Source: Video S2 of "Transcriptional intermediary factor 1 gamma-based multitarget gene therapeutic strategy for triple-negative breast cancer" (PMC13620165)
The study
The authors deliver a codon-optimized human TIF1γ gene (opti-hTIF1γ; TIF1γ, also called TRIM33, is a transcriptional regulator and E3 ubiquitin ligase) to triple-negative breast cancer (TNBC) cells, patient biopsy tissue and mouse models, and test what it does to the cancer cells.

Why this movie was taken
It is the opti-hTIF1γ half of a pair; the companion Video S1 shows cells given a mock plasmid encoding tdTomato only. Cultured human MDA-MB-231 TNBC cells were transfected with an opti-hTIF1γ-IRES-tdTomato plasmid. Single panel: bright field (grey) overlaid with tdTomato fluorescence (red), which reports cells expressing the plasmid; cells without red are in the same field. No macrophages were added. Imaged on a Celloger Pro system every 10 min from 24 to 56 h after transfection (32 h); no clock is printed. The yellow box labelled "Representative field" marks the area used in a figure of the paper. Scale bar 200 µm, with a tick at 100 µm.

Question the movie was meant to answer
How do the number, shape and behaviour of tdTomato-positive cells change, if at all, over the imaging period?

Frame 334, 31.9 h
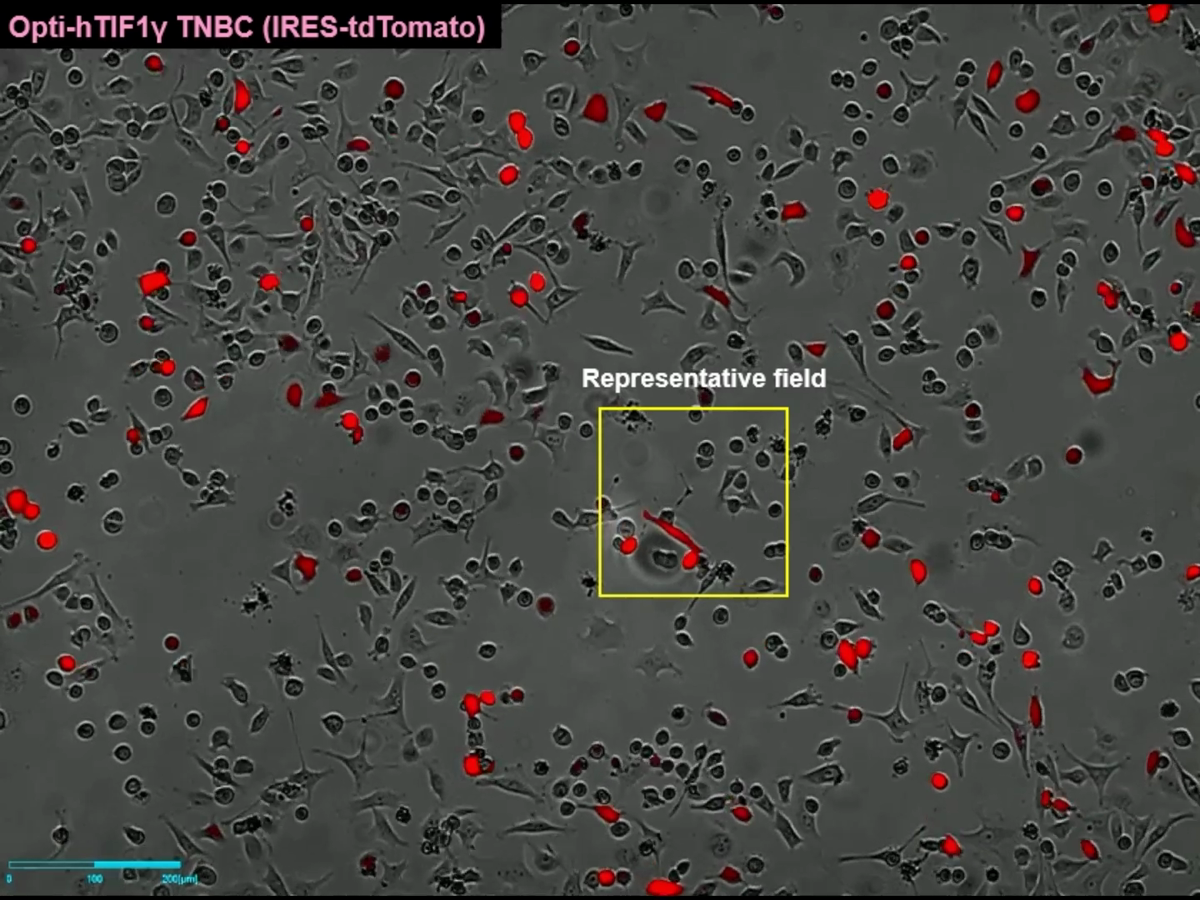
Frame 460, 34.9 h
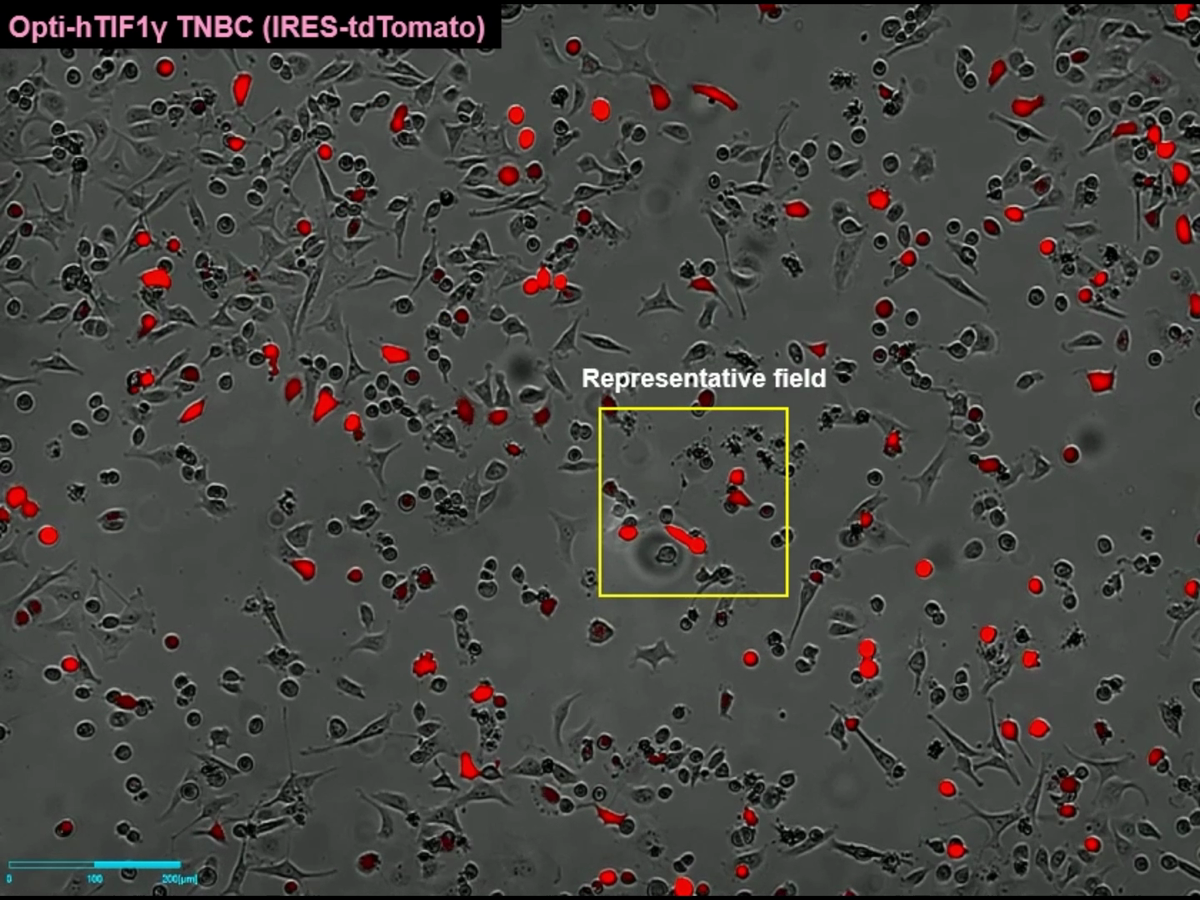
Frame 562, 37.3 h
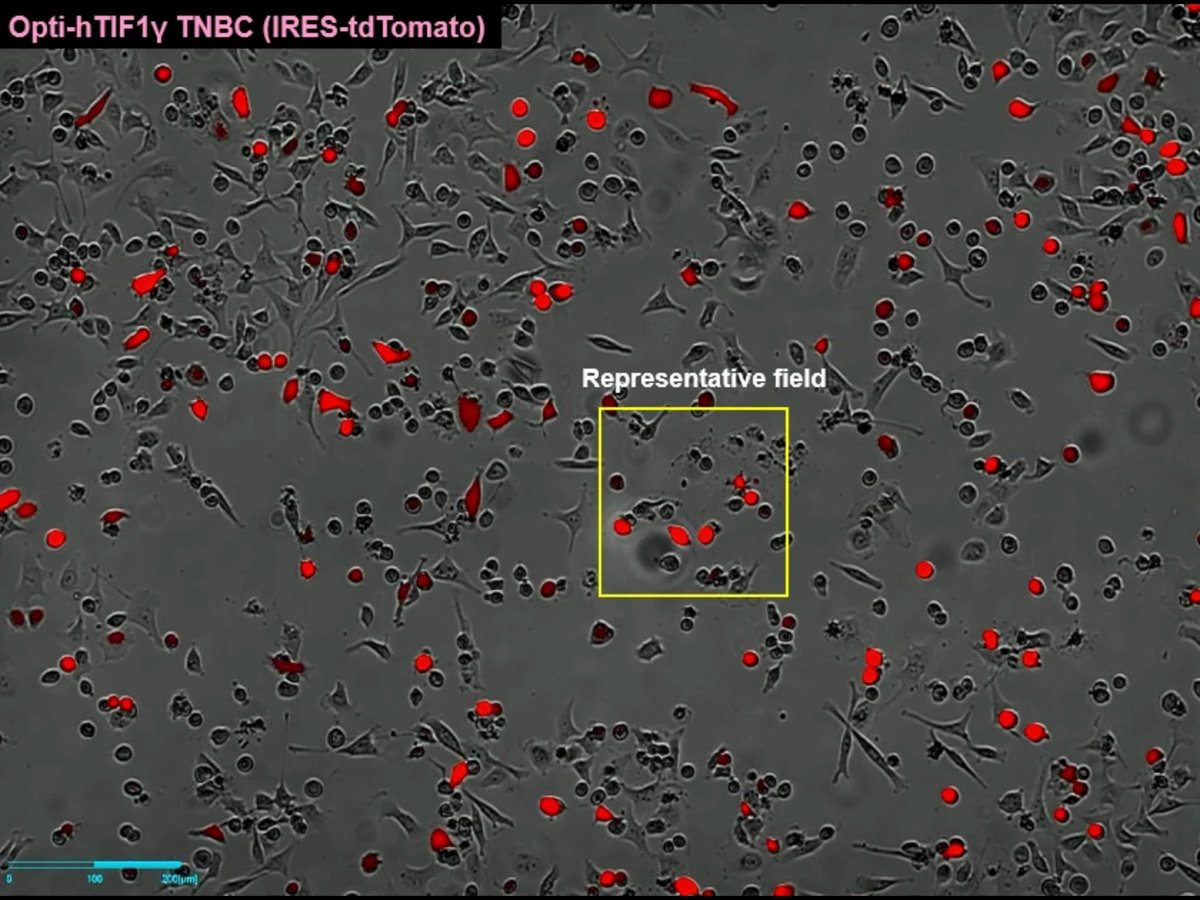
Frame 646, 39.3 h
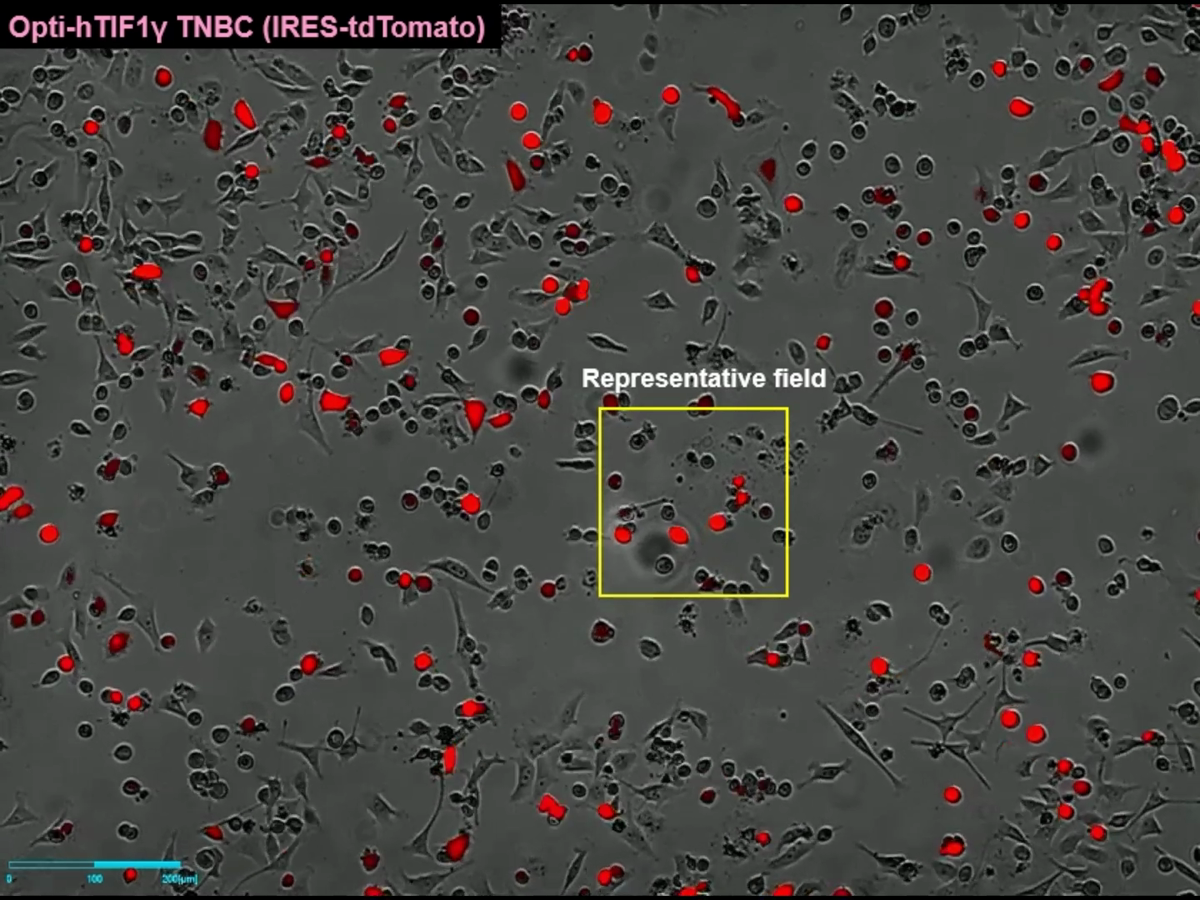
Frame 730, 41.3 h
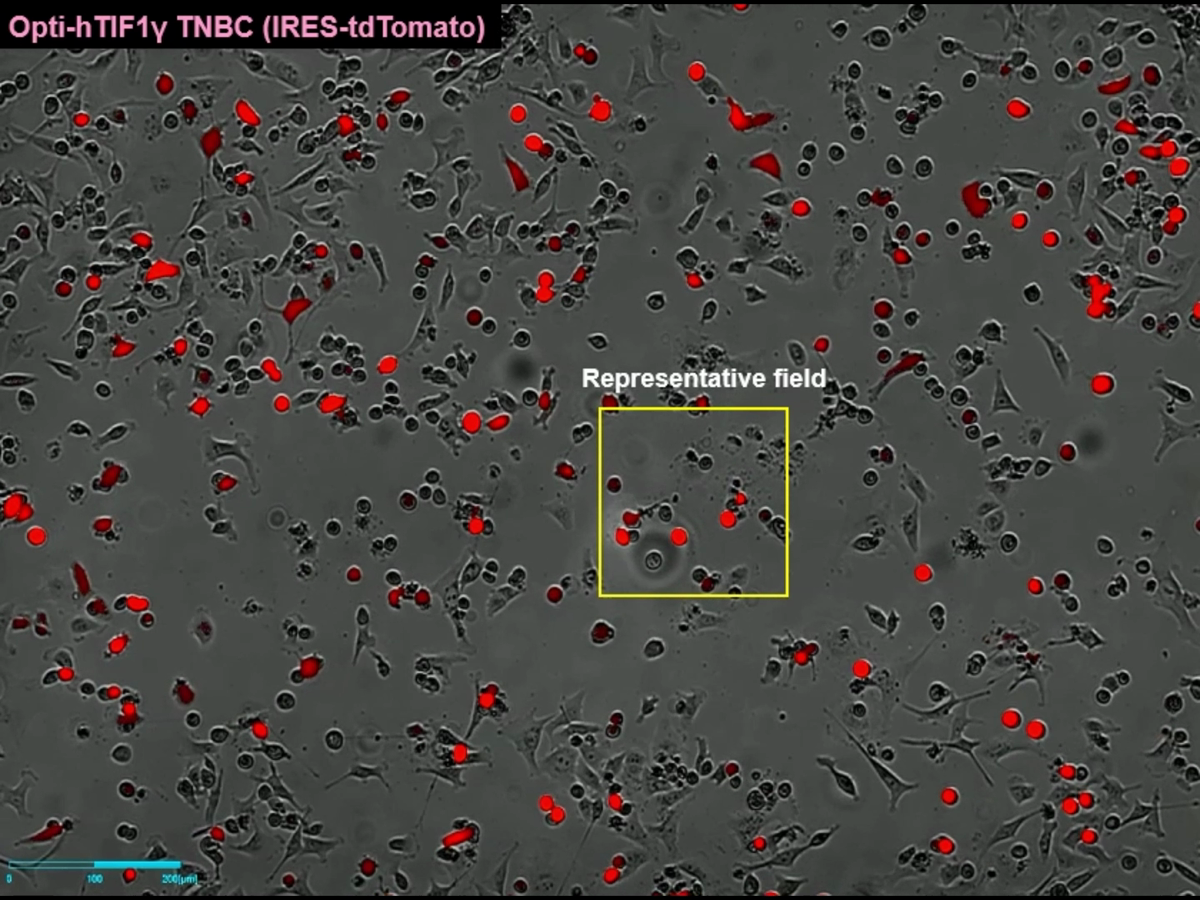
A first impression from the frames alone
A long, ordered delay: expression build-up, hours spread, recoil, then many hours round before any lysis. Seen: two spread dim cells brighten at 32-34 h and stay spread; one rounds at about 41-42 h and is still round and positive at 56 h, the other is round only by about 47 h. A third neighbour is dim and spread at about 35-36 h, bright by 38.6 h, rounded by about 40.4 h, and lyses at 52.3-52.9 h. The steps therefore last about 5-13 h from build-up to rounding and about 12 h from rounding to lysis in the one cell followed to its end. Inference: a slow multi-step programme, such as cell-cycle-dependent arrest followed by death, fits better than immediate toxicity. The notes describe these events separately and not as a life history with lags.

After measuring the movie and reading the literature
Cells round hours after glowing; timing varies widely
Three breast cancer cells carrying the introduced gene did stay spread for hours before rounding, and one burst about 12 hours later, but across this one dish only 4 of 65 tracked cells completed the whole series in view and their waits followed no set timetable.

What cannot be tested comes first: the movie has no cell-cycle, caspase or membrane reporter and there is one field per arm, so arrest, apoptosis and cause are all untested.

What is seen: the named cells do follow the stated order. Cell C becomes detectable at 34.0 h, is bright and spread by 38-39 h, round by 40.4-40.8 h, and lobes and loses its red at 52.3-52.9 h. Cell A is compact by about 47.6 h. Cell B was misread: it contracts at 41 h, becomes angular again, and is stably round only from about 49 h. Both are red at 56 h, so one of three was followed to its end. A fourth expresser beside C stays elongated.

Does the field share a timetable? Of 187 dim-born tracks, 108 were already round when first detectable. Of 65 born spread, 36 rounded in track after 0-14.7 h; 13 of those 36 fall in the claimed 5-13 h, 9 of 65 show both a long spread and a long round phase, and 4 of 65 went through to clean loss. The delay to rounding has a Weibull shape of 1.04 (0.81-1.45), as expected with no set delay. Simulated fixed delays under the same censoring gave 6.9, so the test could have found one. The second step, rounding to loss, is slightly delayed (1.30, 1.12-1.52), partly because my criterion requires an hour of roundness; its range is 1.4-23.7 h and 66 of 245 stayed round over 12 h without loss.

The control is mixed. Some mock cells spread, round, persist about 10 h, fade or fragment, so the steps are not unique to the gene. For onsets at 24-28 h, rounding did not differ, though only 12 opti tracks were available. Against my reading, more opti cells are round at onset (108/187 vs 96/263, P=9e-6), pooled rounding is higher (z=2.6), and mock delays are not memoryless (k=1.61). Crowding and saturation in the mock movie could cause these differences, but I cannot exclude a gene effect on frequency.

The clock is uncertain by up to about 17%.

The paper reports shrinkage, fragmentation and bulk apoptosis markers but, in the passages read, no lags; no figure could be viewed. The nearest work opened films another IRES-reporter transgene with Fucci and shows long rounding before death, mixed fates and control-vector deaths. What remains new is only timing numbers from one field. The described life history is a real but selected example, and a slow ordered programme is not supported.

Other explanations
1. Payload-driven slow programme (first reader). FOR: cell C; more round cells and more rounding in opti; bulk cleaved caspase-3 and lower cyclin D1; Vpr precedent. AGAINST: no set delay to rounding (k=1.04), 9 of 65 with the long-long pattern, 4 of 65 through to loss, same steps in some mock cells, cell D does not round. About 15%.
2. Prolonged mitosis then death. FOR: cell C is smooth and round for 12 h, then lobes. AGAINST: no chromatin visible; drug-arrested cells show roughly normal durations with minimum well above zero (PMC3006339), whereas round-to-loss here runs 1.4-23.7 h with k=1.30; those distributions are slippage times, so the comparison is loose. About 5%.
3. Detection/display effect as the whole explanation: red threshold delays onset and mock saturation inflates cells (median about 600 vs 225 px). It may make the opti-mock differences but not the rounding seen in bright field. About 5%.

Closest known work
PMC3899331 (opened, passages), nearest: Vpr-IRES-ECFP in HeLa/Fucci2, filmed 24-96 h after transfection. Same: IRES-reporter cells, long rounding before death, mixed fates, and about 27% of control-vector cells die. Differs: gene, cell line, and a Fucci reporter that shows G2 arrest. Left as new here: only the timing numbers for opti-hTIF1γ in MDA-MB-231, one field.
PMC3006339 (opened, passages): variable fate and duration in drug-induced mitotic arrest; no transgene.
PMC12434679 (opened, passages): toxicity ascribed to plasmid itself; nanoelectroporation of beta cells, no rounding times.
PMC4461398, PMC5785974 (not opened, abstracts): cell-to-cell variability in TRAIL-induced death.
PMC6783507 (not opened, abstract): review of TIF1γ in cancer.
PMC13620165 (source, passages): shrinkage and fragmentation, no lags.

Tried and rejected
- Mock round-to-loss times: thumbnails show most mock 'losses' are merges with bright neighbours; not used.
- First lag table without swap censoring: replaced by a check, because identities jump (track D jumped onto C at 42 h).
- Red-negative round cells: counts fall over time in both movies (173 to 85 and 131 to 47), so they do not show growing culture-wide toxicity; the detector also misses cells and hits non-round ones. Used neither way.
- Main-movie losses: of 18 thumbnails most show fading or fragmentation, a few sink below threshold or drift off; 52 is an upper figure.
- My earlier wording that rounding is equally specific to both arms: withdrawn after a check showed more round cells at onset in opti.
- A check gave no output; rerun as checks.

